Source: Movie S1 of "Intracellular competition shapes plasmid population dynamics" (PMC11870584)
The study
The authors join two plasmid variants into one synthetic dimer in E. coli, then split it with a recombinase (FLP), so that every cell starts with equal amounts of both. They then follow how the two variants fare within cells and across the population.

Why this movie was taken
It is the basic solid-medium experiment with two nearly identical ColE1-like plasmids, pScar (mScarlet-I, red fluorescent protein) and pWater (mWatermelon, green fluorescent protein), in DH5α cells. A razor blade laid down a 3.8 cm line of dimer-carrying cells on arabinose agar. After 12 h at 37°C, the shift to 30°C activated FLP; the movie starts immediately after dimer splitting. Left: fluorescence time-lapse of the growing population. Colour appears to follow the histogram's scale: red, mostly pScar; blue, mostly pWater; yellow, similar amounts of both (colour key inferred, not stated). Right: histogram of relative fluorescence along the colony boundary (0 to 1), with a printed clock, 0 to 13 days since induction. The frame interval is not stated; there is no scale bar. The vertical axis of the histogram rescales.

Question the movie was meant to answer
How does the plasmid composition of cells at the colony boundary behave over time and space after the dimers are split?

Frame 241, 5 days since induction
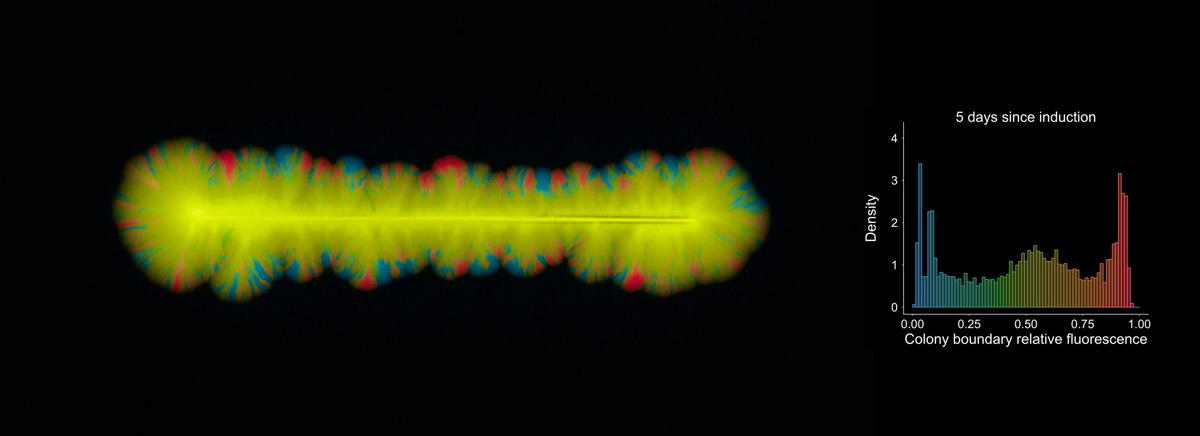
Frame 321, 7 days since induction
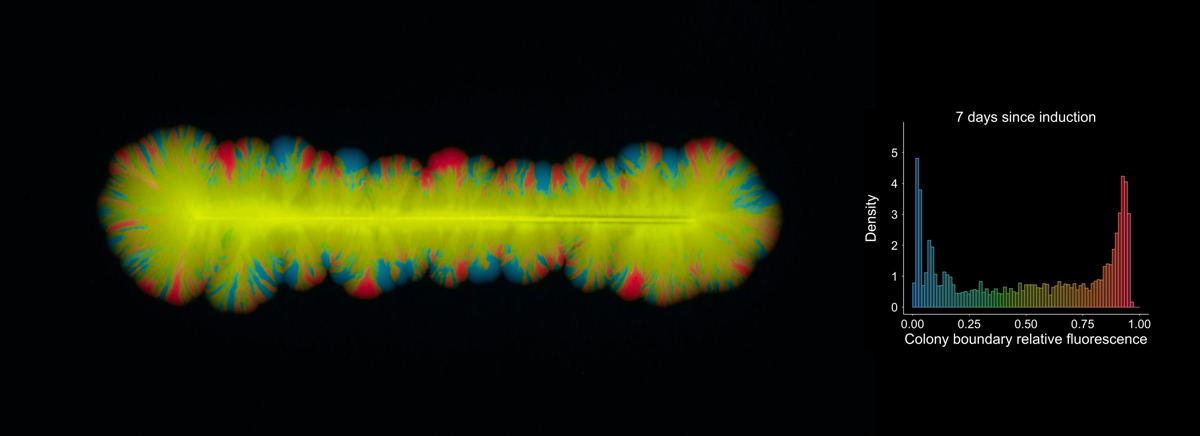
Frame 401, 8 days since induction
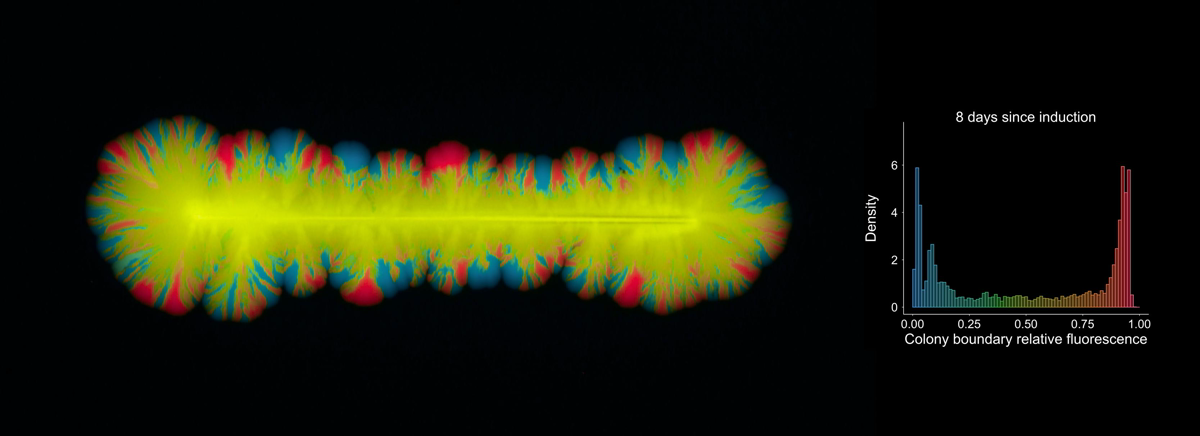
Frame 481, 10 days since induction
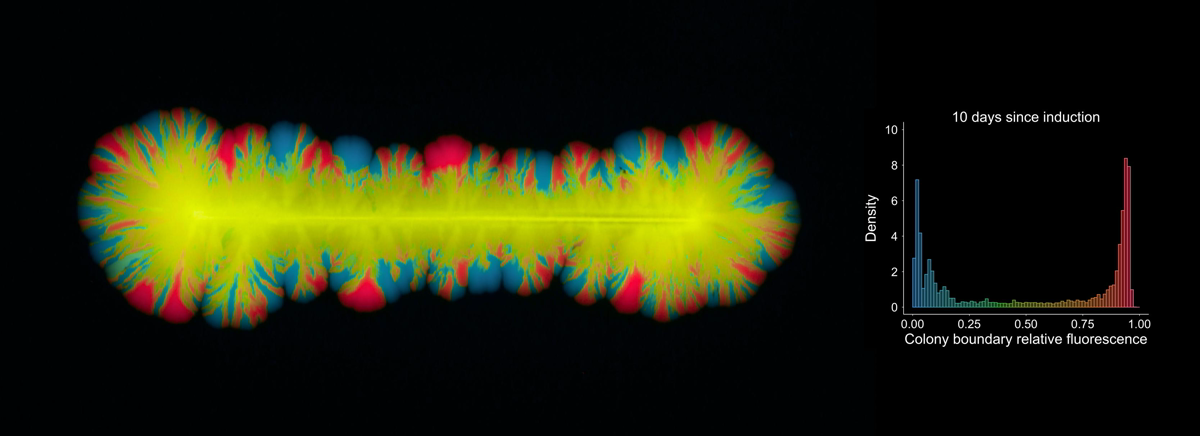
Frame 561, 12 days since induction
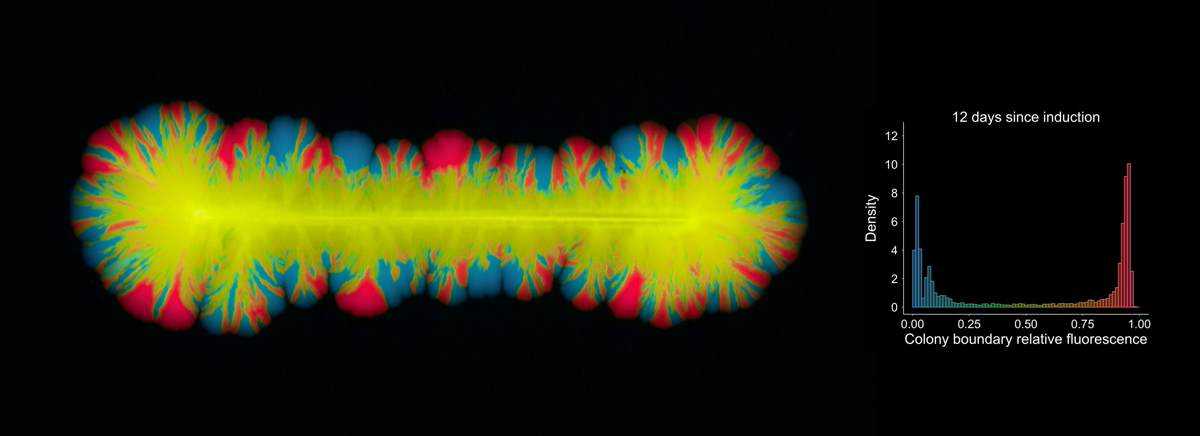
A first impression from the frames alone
Broad sectors hold an intermediate, biased ratio instead of quickly becoming pure. Frames: a pWater-biased wedge, paler than its pWater neighbours, appears by about frames 219-237. It widens outward with fairly uniform hue and sharp borders, and stays distinguishable to the end. Pale pScar-biased sectors elsewhere in the lobe also keep a partial hue over long radial distances before purer streaks appear. Simple drift should make an intermediate lineage break into both pure types as it grows. Established: splitting a dimer by FLP leaves an FRT site on each product, and FLP recombination is reversible, so monomers can in principle be rejoined. Inference: a founder carrying a mixed multimer, for example two pWater units joined to one pScar, would inherit an intermediate ratio nearly without drift. Higher copy number, a pure clone layered over mixed cells, or simply slow drift are alternatives. Such lineages might also add to the readings near 0.08-0.14.

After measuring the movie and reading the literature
A bacterial lineage keeps its mixed plasmid ratio
In one bacterial colony where most of the growing edge ends up with only one of two rival plasmids, a single green-leaning wedge keeps a mixture of both for about a week; why it does so was not tested.

The cause of this finding is untested: deciding it needs DNA or single cells, which no movie shows.

When a cell carries two incompatible plasmids, chance sorting at division should give daughters with only one. Movie S1 shows this across a colony. The question was whether some broad sectors instead keep a biased mixture.

One does: 1 wedge in 1 colony. A pale green wedge on the left lobe appears between frames 191 and 237 and widens with sharp flanks. With the movie's histogram colours as a ruler, its growing edge reads 0.28-0.33 from frame 221 to 551, about seven days, then 0.38, until a red neighbour crosses its axis. It is the largest uniform green-biased patch, 133 pixels against 12 for the next. Of 2,668 outward paths starting at 0.25-0.75, 3 held their ratio, all in this wedge. That test is limited: it kept only about half of the pure paths, paths in a sector are not independent, and 11 of 288 paths starting at 0.15-0.25 also held and were not located. The pale red sectors of the original note fail: 0 of 639 paths held.

Movie S5, with another dimer and trimethoprim, has an amber sector whose interior settles at 0.57-0.60, though its fresh edge is redder, 0.61-0.68. It is related but not a clean repeat: drug selection may help retain both plasmids, and a third of that rim is still intermediate near the end.

The leading explanation, at about 40%, is that the founder carried the plasmids joined as a multimer that recombination no longer separated. The source reports reversible splitting, about 5% of plasmid not monomeric, and a replication advantage of dimers when FLP is inactivated. But active FLP should keep resolving multimers, and colour cannot tell 1:2 from 1:3. Slow drift (about 25%) is a serious rival, since rim heteroplasmy halves only every five days in S1 and the wedge was picked for standing out. A change raising copy number (about 25%) would fit its somewhat high brightness. Layered pure clones are less likely: the edge is intermediate on arrival, and mixed pure cells demix quickly.

The source treats heteroplasmic sectors as remnants and re-dimerisation as transient; I found no fixed-ratio lineage in what I read, and the Science version could not be opened. Heritable hetero-multimers that preserve coexistence are known (PMC7500096). Only the constant-ratio colony sector would be new.

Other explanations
1. Ordinary slow within-cell drift, about 25%. For: the source reports a long heteroplasmy half-life (16 h, 22 divisions in liquid); at the colony rim it is only about 1.3 half-lives over the wedge's 330 frames, and in S5 the half-life is about 411 frames with 33% of the rim still intermediate at frame 601. So one long-lived sector is not very improbable. Two stable S5 paths lie outside the amber sector. Against: unusually smooth texture; no other path from 0.25-0.75 held in S1.
2. Raised copy number or host change slowing drift, about 25%. For: the wedge is at the 85th-95th brightness percentile for its ratio and depth, the S5 sector at the 97th-99th; S5 has other bright streaks. Against: comparison pixels are largely blurred borders; excess in the wedge is about 10-25%.
3. Layered or sub-pixel mixture of pure clones, about 8%. Against: intermediate at the edge on arrival; mixed pure cells demix into coarse sectors (Fig. S2). Not excluded without single cells.
4. Display artefact, about 2%. Against: many pixels wide, fixed position for hundreds of frames.
For S5 only: trimethoprim selection on the dfrA plasmid could help keep a mixture, so it is not a clean repeat.

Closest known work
Nearest: PMC7500096 (opened, keyword passages), Hulter et al. 2020: competing pBBR1-type plasmids fuse into heritable tandem hetero-multimers that keep both variants together. Same: physical joining as an escape from incompatibility. Differs: different replicon, MG1655 for re-transformation, shown by gels and digests, no spatial lineage. What would be left as new is only a constant-ratio sector seen in a growing colony; the mechanism, if it applies here, is already known.
PMC12012879 (opened, keyword passages): multimers are rare in JM109, but a transformed dimer can stay stable; discusses the dimer catastrophe. Differs: one plasmid type, no competition.
PMC11870584 (source, opened): reversible FLP re-dimerisation, called transient.
PMC11799102 (not opened, abstract opening only): theory of heterozygosity on multicopy plasmids lost by segregation.

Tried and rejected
Display or blur artefact: rejected by width and persistence. Pale pScar sectors as a mirror case: rejected, 0 of 639 stable paths. Exact stoichiometry from hue: rejected, 1:2 and 1:3 both lie within error. Wedge as source of the 0.08-0.14 rim readings: rejected, its ratio is far higher. Growth advantage: no sign; the wedge's side of the lobe expanded more slowly over a broad range of angles. Brightness as proof of higher copy number: not decisive.

